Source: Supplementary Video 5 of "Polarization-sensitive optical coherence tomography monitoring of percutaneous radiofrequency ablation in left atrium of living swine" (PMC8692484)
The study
The authors built a catheter that delivers radiofrequency (RF) energy and images tissue through its tip by polarization-sensitive optical coherence tomography (PSOCT). They test it on the left atrial wall of swine, in excised tissue and living healthy pigs.

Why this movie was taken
It follows one ablation site over time, apparently in the left atrial appendage of a living pig; the frames carry no site label, so site and preparation (living or excised) are not certain. No stain or dye is used. Top left: structural image (grey, intensity SNR in dB). Top right: net retardance (colour, 0 to 2.5 rad), the effect of birefringence accumulated through depth. Birefringence is an optical property of well-aligned tissue such as muscle and collagen. Bottom: birefringence averaged across A-lines, by depth (µm) and time (colour, ×10^-3), with a white curve for the average (right axis). The printed clock runs from 1 to 45 s. The paper notes that probe reflections can appear as artifacts.

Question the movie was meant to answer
Do wall structure, net retardance and birefringence change during RF delivery, and if so when and at what depths?

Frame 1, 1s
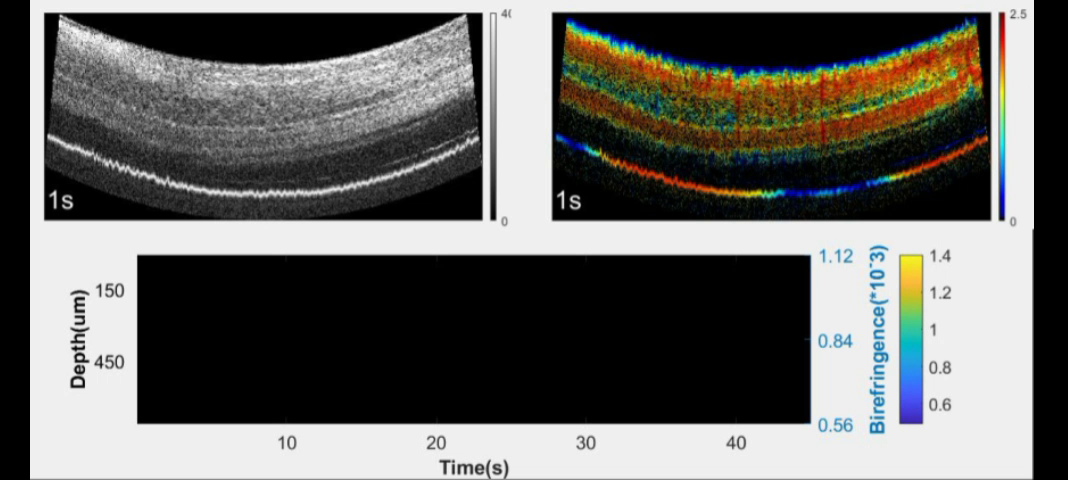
The wall of the left atrium is a thin sheet of working muscle lined by endocardium, an endothelium lying on collagen and elastin. Beneath it, cardiomyocytes run in bundles, each packed with parallel actin and myosin filaments that shorten to contract the chamber, while gap junctions pass the electrical impulse from cell to cell. That filament order, together with aligned collagen, makes the tissue birefringent. RF current heats tissue resistively. In other work, heating myocardium above roughly 50 °C kills the myocytes and denatures their proteins, and the resulting lesion blocks conduction. The experiment asks whether the loss of molecular order can be followed as it happens.

At 1 s the wall still appears layered and optically ordered: backscatter is strong near the surface and fades with depth, with fine laminae running along the wall. Net retardance is low at the surface, climbs within a short depth, dips, then rises again. Such banding fits light accumulating and cycling its polarization delay through aligned muscle, probably with some collagen, so a dip need not mean disordered tissue. The sharp deep line is probably a probe reflection, not an anatomical boundary. The birefringence map is still empty, so this frame gives no numerical baseline, and nothing shows whether RF is on yet.

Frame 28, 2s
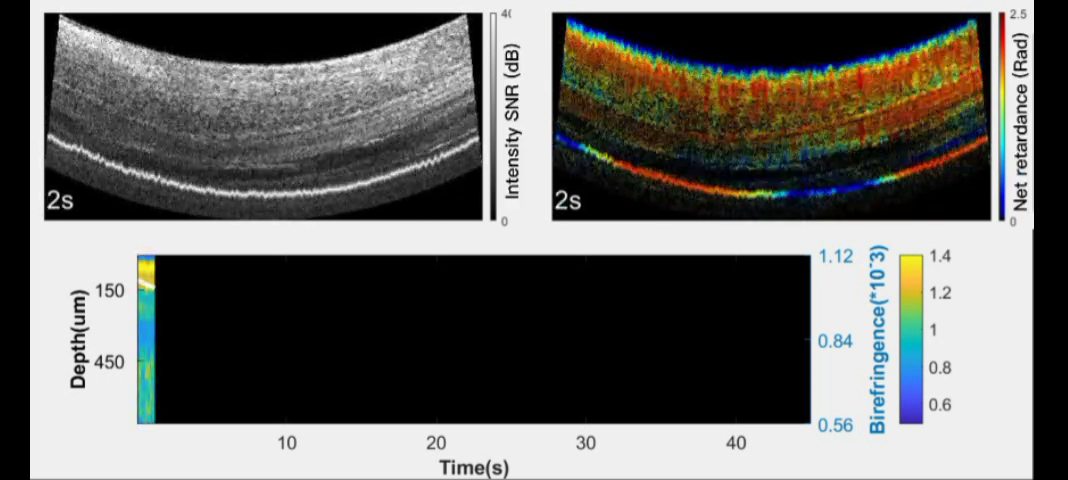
The wall still keeps its layered molecular order, and the birefringence map now gives the missing baseline. Below a thin, low-valued surface strip, birefringence peaks at about 1.3-1.4 × 10⁻³ down to roughly 100 µm and is still near 1.2 at 150 µm. It falls to about 0.8-0.9 near 250-400 µm and recovers to around 1.0 deeper. The surface strip is probably endocardium and the strongly birefringent layer beneath it well-aligned muscle, since swine left atrium imaged outside the body shows a weakly birefringent endocardium over more birefringent myocardium (PMC13053061). A collagen-rich layer is possible; without histology these assignments are guesses.

The average slips only from about 1.04 to 1.01. That is too small and brief to call protein denaturation, and the depth pattern holds. The retardance bands look more blended at 2 s, but they blur and re-form within this second while deep laminae shift beneath a steady surface. Such reversible change fits a wall moving against the catheter, perhaps with the heartbeat, better than irreversible heat damage. Whether RF is on remains unknown.

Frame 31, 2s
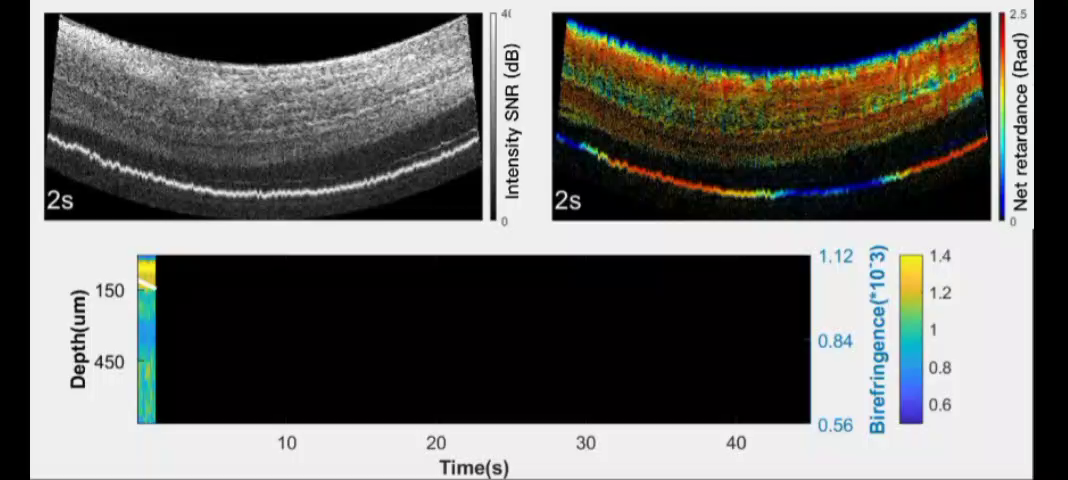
The wall keeps its ordered, birefringent architecture, and what changes within this same second is probably its mechanical position rather than its molecules. Mid-depth laminae stand out more clearly, and the deep wall now ends in a more distinct edge above a darker zone, where faint layers lay just before. The endocardial surface stays against the probe. A strip of lower net retardance has also re-formed along one side of the mid-wall, where retardance had been more uniformly high.

If the preparation is living, contraction or blood-driven motion could slide different muscle bundles through the imaging plane and tilt their fibres, altering both scattering and accumulated retardance. Small catheter movement would do the same. Protein denaturation is a poor fit: the depth profile of birefringence is essentially unchanged, with the strongly birefringent upper layer intact and the average still near 1.01 × 10⁻³. No lesion is evident yet.

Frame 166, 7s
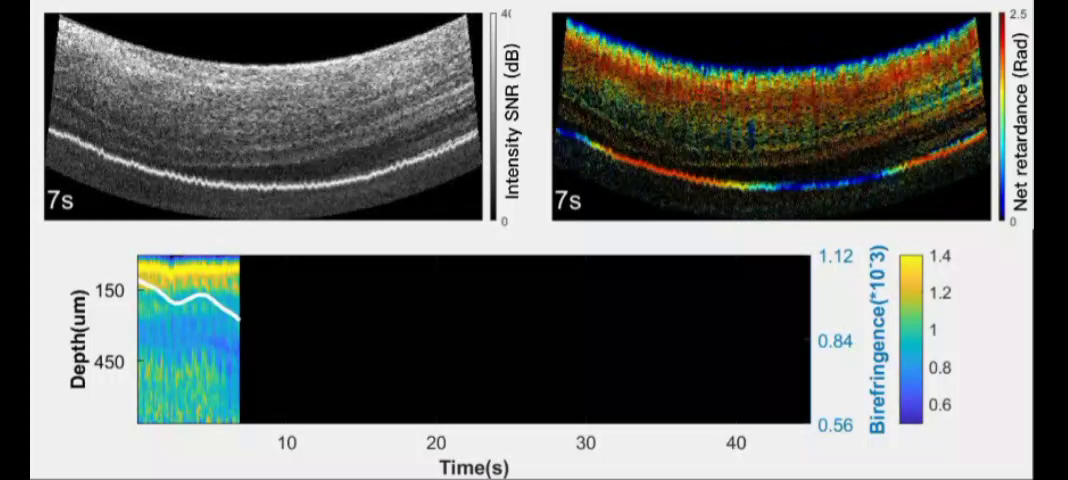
The deeper wall, probably muscle, is starting to lose optical order, while the layer just under the surface largely keeps its own. Average birefringence first dips to about 0.96 × 10⁻³ near 2.7 s and partly recovers to 0.99. Around that dip the surface briefly shifts and mid-wall net retardance collapses on one side for only about a tenth of a second, which fits motion or changing contact. The laminae also pulse about 1.5 times per second throughout; at about 90 per minute this is probably the heartbeat, so the preparation is probably living. A dark gap that opens deep in the wall for about a tenth of a second near 4 s fits the same movement.

The later fall looks different. From about 4.5 s the average drops steadily to about 0.91, and from about 5-5.5 s values below 400 µm slip from near 1.0 toward 0.8. The upper layer still peaks near 1.4, though its lower part, around 80-110 µm, begins to fade after about 6 s.

If RF is on, heat could be disordering myofilaments first: in pork muscle, myosin unfolds at 54-58 °C and collagen at 65-67 °C (PMC10417705), and convective surface cooling could also spare the top. But deep backscatter weakens after about 5.5 s, so fibre tilt or weaker signal could lower the estimate too. Whether the loss persists will help separate these.

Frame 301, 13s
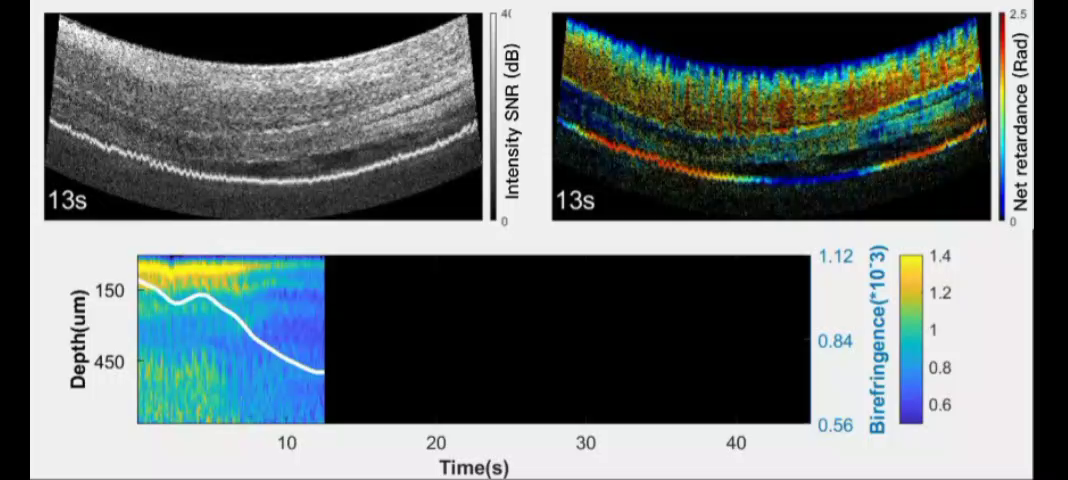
The wall is now losing molecular alignment through its whole imaged depth, as expected if RF heat is denaturing its fibrous proteins. Average birefringence falls from 0.91 to about 0.73 × 10⁻³, fastest until about 8 s, then more slowly, flattening near 12 s. The deep loss persists; the upper layer drops from about 1.4 to below 1.0 between about 7 and 10 s, and much of the zone around 150-350 µm falls last, from about 8 s, to 0.65-0.7. A thin subsurface strip stays slightly higher, near 0.9-0.95. So the upper layer was delayed, not spared; deeper heating, a cooled surface or differing fibre composition could each explain the delay.

Net retardance agrees: light must travel about twice as deep to gain the same delay, and the bands stretch downward. The low-retardance zone that now appears under the upper wall is probably a stretched band folding over, not a separate loss of order. Deep backscatter first dips, then by about 9-10 s rises roughly 2 dB above its starting level; scattering also rises during RF lesion formation in living swine right atrium (PMC7210786).

The upper laminae pulse much less with each beat, while the deeper ones keep moving. Probably the heated muscle has stiffened or stopped shortening, though lower lamina contrast could also reduce the pulsation. Lasting tilt or compression remains possible, and cell death is not shown directly.

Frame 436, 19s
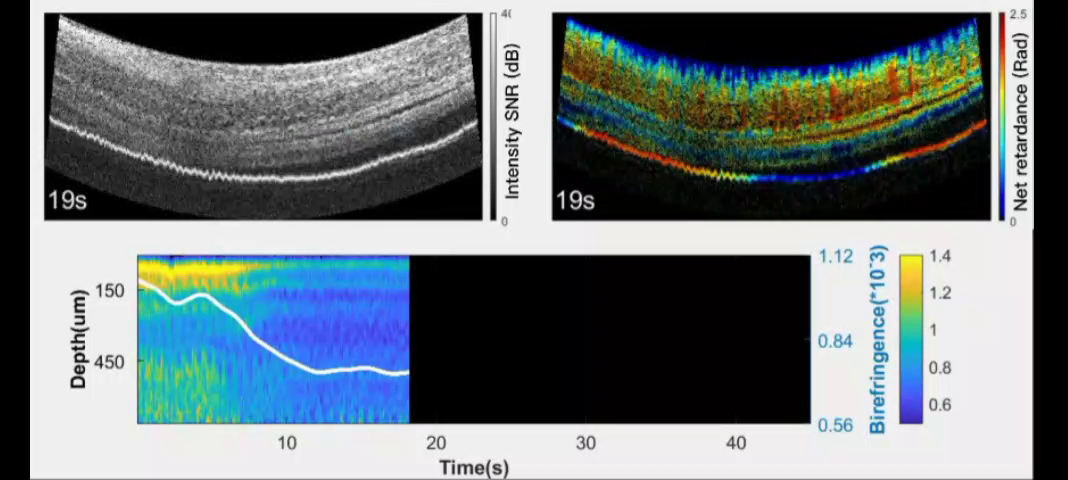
The wall has stopped losing optical order quickly and settled into a low-birefringence state. After falling until about 12 s, the average stays at 0.73-0.75 × 10⁻³, with a slight rise near 15 s too small to count as recovery. The depth pattern also holds: a thin subsurface strip stays near 0.9-0.95, the zone at about 200-400 µm remains lowest, and the deepest tissue lies between.

Meanwhile the heart probably keeps beating: mid-wall and deep laminae still pulse about 1.5 times per second, and deep retardance swings widely within every second, while the upper laminae now pulse only weakly. Because the average barely follows these beats, reversible tilting looks a weaker explanation for the earlier loss; a lasting change in contact or compression is still possible.

Probably the most heat-labile fibre order has already gone, and unfolded proteins would not realign within seconds. Alternatively, temperature has levelled off, RF has stopped, or the measurement is near its noise floor. Retardance still builds beneath the surface, so some alignment probably survives.

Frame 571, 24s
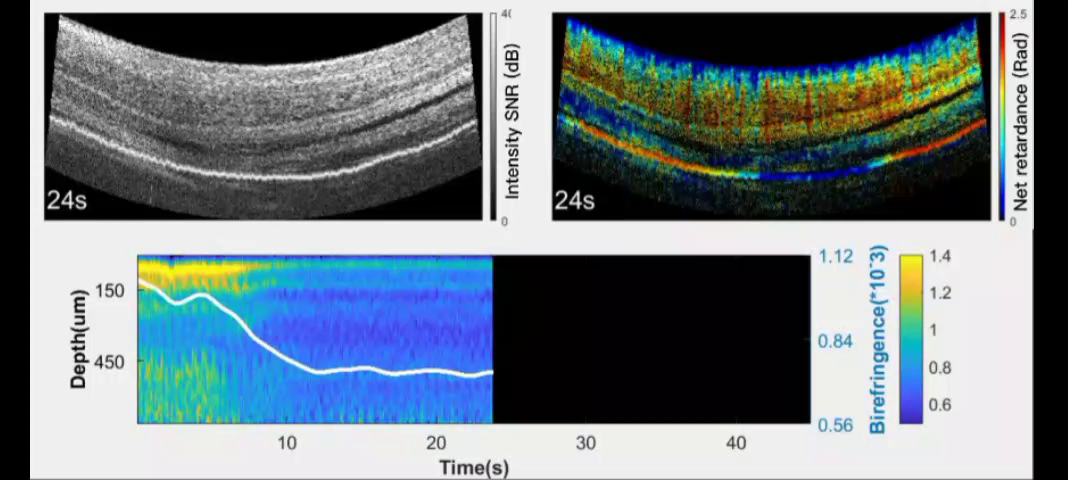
The wall holds its low-order state: average birefringence stays at about 0.72-0.74 × 10⁻³, so the loss has now lasted over ten seconds without recovery. The thin subsurface strip remains near 0.9-0.95 and the zone around 200-400 µm remains lowest. This lasting depth contrast makes a uniform noise floor less likely, at least in the upper wall; probably some fibre order survives there, in collagen or in incompletely denatured muscle.

The deeper wall is still mobile. Its laminae fade, separate and return within fractions of a second, with a pulse still near 1.5 per second, and dark gaps between them open and close, so these are probably tissue planes moving with the heartbeat rather than new lesion tears. Retardance still builds beneath the surface, while deep retardance comes and goes with these layers.

The average rises and falls slightly and far more slowly than the beat, with crests near 15 and 20 s. Breathing could tilt the wall at such a pace, but two small cycles cannot establish that. Stable birefringence would fit completed denaturation or steady temperature equally well.

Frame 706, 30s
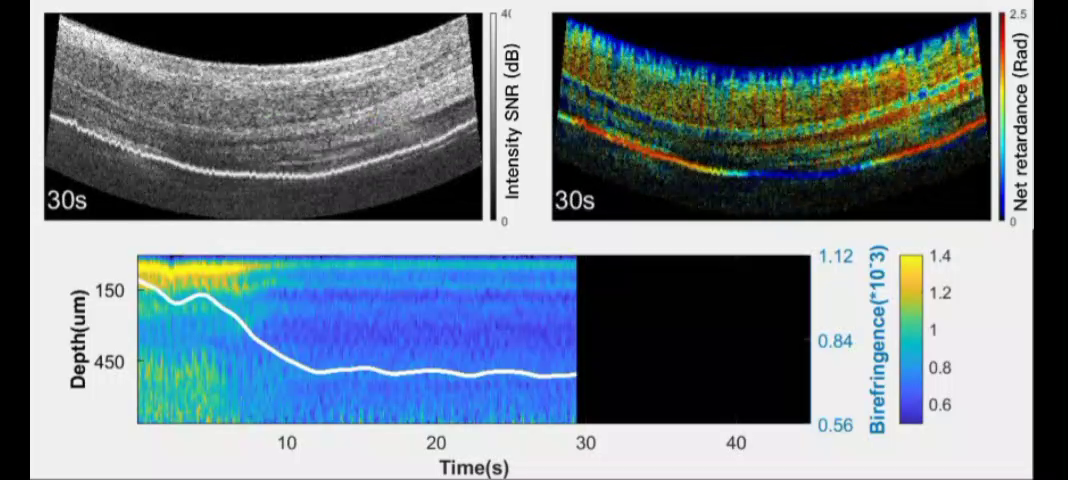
The wall keeps its reduced molecular order, with average birefringence about 0.72-0.73 × 10⁻³ and the thin subsurface strip near 0.9 above the low zone at 200-400 µm. More than fifteen seconds without recovery fits irreversible protein unfolding better than a passing contact change, though lasting compression is not excluded.

What has strengthened is the case for a second, slower rhythm beneath the heartbeat. The average crests again near 25 s and dips near 27 s, a third cycle spaced about 5 s after those near 15 and 20 s. The dip near 3 s fits the same spacing, so it was probably mechanical too. About twelve cycles per minute would suit a ventilated animal, and a pulse near 90 per minute in the deeper wall already favours a living preparation, but no respiratory trace or ECG confirms either source.

Deep tissue planes keep separating and closing several times within each few seconds, so the dark gap seen at 24 s and the fine laminae at 30 s are two moments of this movement. They look like sliding or tilting layers, not a lasting change or regained fibre order.

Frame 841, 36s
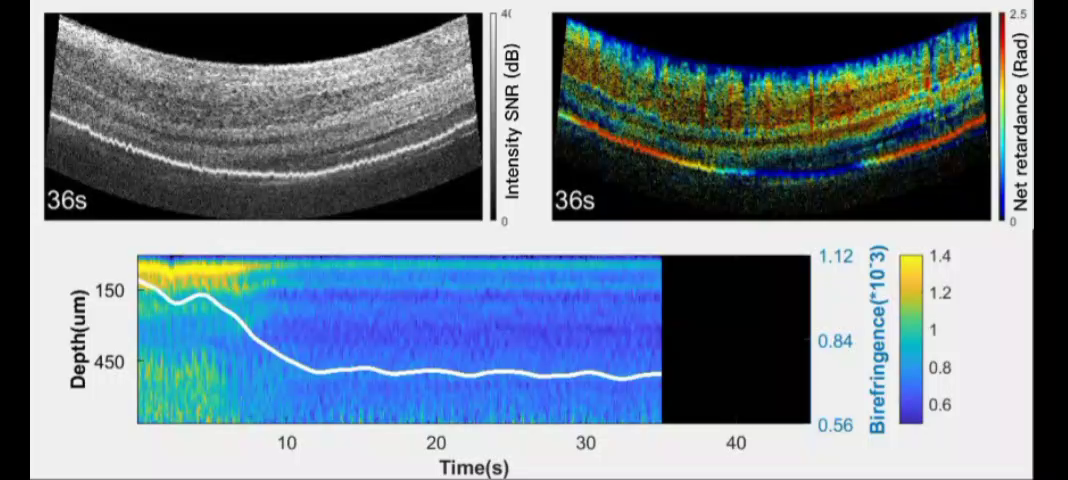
The wall stays in its low-order state while a regular movement, probably mechanical, continues on top of it. Average birefringence crests near 30 s at about 0.73 × 10⁻³, dips to about 0.71 near 32-33 s and returns to about 0.725 by 35 s. This fourth cycle keeps the 5 s spacing, strengthening the case for ventilation, though still without a respiratory trace.

The deep low-retardance bands follow a faster rhythm. They open and fill repeatedly within each second in the still-pulsing deeper wall, before, during and after the dip, and are if anything slightly broader near the crests. They therefore probably reflect heartbeat-driven movement of tissue planes and stretched retardance bands rather than the cause of the slow dip. That dip is shared by retardance in the upper wall, so a small change in contact or fibre tilt there is likelier.

The movement changes the average by only about 0.02, against the earlier lasting loss of 0.25-0.3. The subsurface strip near 0.9 and the low zone at 200-400 µm persist. The crests have slipped by about 0.01-0.02 since 15 s, so the wall shows a very slow further decline and no recovery, which still fits irreversible denaturation with some fibre order surviving.

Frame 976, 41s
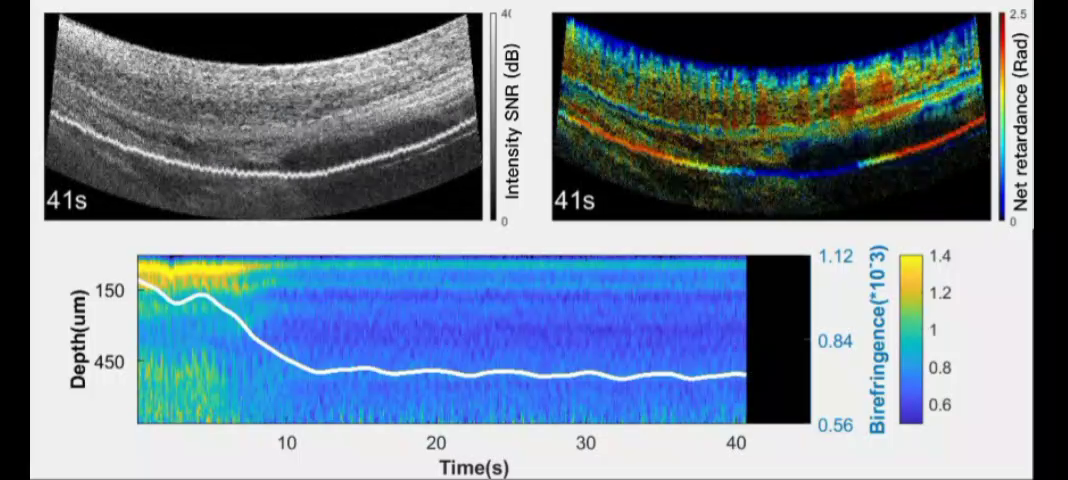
The wall holds its low-order state through another slow mechanical cycle, with no sign that its fibres are realigning. Average birefringence crests near 35 s, dips to about 0.71 × 10⁻³ near 37 s and is back near 0.725 by 40 s. This fifth cycle keeps roughly the same spacing, still without a respiratory trace. The dark, low-retardance bands under the upper wall open and fill with the faster movement throughout the cycle, so they do not mark the dip.

At 41 s, a larger weakly scattering pocket has opened on one side of the deep wall, and net retardance is lost there. A similar gap opened near 40 s and closed within about a tenth of a second, and another opened near 4 s, before birefringence had begun its lasting fall. A brief, returning gap of this kind fits deep tissue planes, or the outer wall and its surroundings, parting with the heartbeat, perhaps around blood or fluid. Steam is a poor fit: it would be expected to build up rather than vanish between beats, the laminae above remain continuous, and the average does not jump.

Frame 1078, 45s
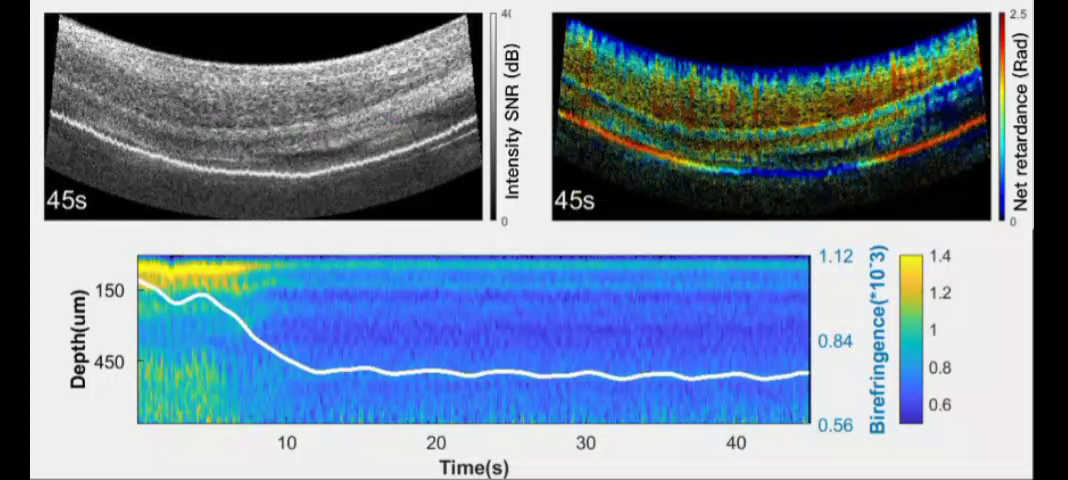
The wall ends the recording in its low-order state, with average birefringence near 0.73 × 10⁻³ against about 1.04 at the start. The pocket in the deep wall closes in about a tenth of a second, with laminae and retardance filling its place, so a lasting tear or trapped steam is unlikely. A similar gap flashes open on the same side near 45 s, fitting tissue planes that part and meet with the beat.

A sixth small cycle passes: the average dips to about 0.71 near 42 s and recovers by 44-45 s, again consistent with ventilation. The low-retardance bands beneath the upper wall keep fluctuating within each second and do not single out this dip.

Three things therefore separate: a fast pulse near 1.5 per second, probably the heartbeat, which remains clearest in the mid and deeper wall; a slow ripple about 5 s long, probably breathing; and one sustained loss between about 4.5 and 12 s, first clear in the deeper wall, then in the upper layer, and last in much of the middle. With no recovery for over thirty seconds, irreversible protein denaturation is the likeliest cause. RF timing, cell death and conduction block remain unshown.

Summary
The atrial wall owes its birefringence to aligned myofilaments and collagen. Heating that unfolds these proteins should lower it, whereas movement should alter it reversibly.

At 1-2 s the wall is layered and ordered. Average birefringence is about 1.04 × 10⁻³ and highest (up to 1.3-1.4) in the upper 150 µm, probably muscle under a thin, weakly birefringent endocardium. The laminae pulse about 1.5 times per second, so the animal is probably alive. A brief dip near 3 s partly recovers, so it was probably mechanical.

From about 4.5 s the average falls steadily. The loss is evident below 400 µm by 5-6 s, in the upper layer from about 6.5-7 s, and in much of the 150-350 µm zone last, from about 8 s. By 12 s the average is near 0.73. It stays at 0.71-0.74 to 45 s, with ripples about 5 s apart, probably ventilation, and a very slow downward drift. The laminae persist, so the wall lost molecular alignment while keeping its gross architecture. Irreversible denaturation is the likeliest cause, but temperature and cell death were not measured.

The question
The movie answers partly. Birefringence clearly changes: it falls by about a quarter between roughly 4.5 and 12 s (nearly 30% from the start), first clearly below 400 µm, then in the upper 150 µm, then in much of the middle, with 200-400 µm ending lowest. The 7 s and 19 s frames show the fall, and those at 36 s and 45 s its persistence. Net retardance changes too: by 12-14 s light travels about twice as deep to gain the same delay, so the bands stretch downward, although deep retardance also fluctuates with every beat. Gross structure is kept, but deep backscatter rises by roughly 2 dB from about 9 s and stays raised, and the upper laminae pulse much less with each beat. Swine atria elsewhere show the same pairing of lost birefringence and increased scattering during RF, settling in about 10 s (PMC7210786; PMC13053061). Because RF on and off times are not shown and there is no unheated control at this site, the link to RF delivery is inferred.

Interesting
First, deep tissue loses order before the upper layer, by about 1-2 s. Contact may cool the surface, or the layers may differ in fibre composition. The order is moderately certain, since weak deep signal makes estimates noisy; the cause is a guess. Depth-resolved temperature measurements with matched histology would test it.

Second, a thin subsurface strip keeps more birefringence than the rest of the upper wall, but it is not spared: it falls from 1.2-1.4 to about 0.9 × 10⁻³. It may hold surviving collagen or partly ordered muscle. Its persistence is fairly certain, its identity is not. Picrosirius red, second-harmonic imaging and viability staining of the same site would help.

Third, two rhythms survive the loss of order. Deep gaps and low-retardance bands open and close within fractions of a second, probably with the heartbeat, and similar gaps appear before the lasting fall. The slow 5 s ripple is shared by the upper-wall retardance, and its dips do not coincide with the deep bands. Meanwhile the pulsing of the upper laminae shrinks to about a third, possibly because heated muscle stiffens or stops shortening. The rhythms are fairly certain, their sources are not. Recording ECG and airway pressure, with a brief ventilation pause, would separate them.

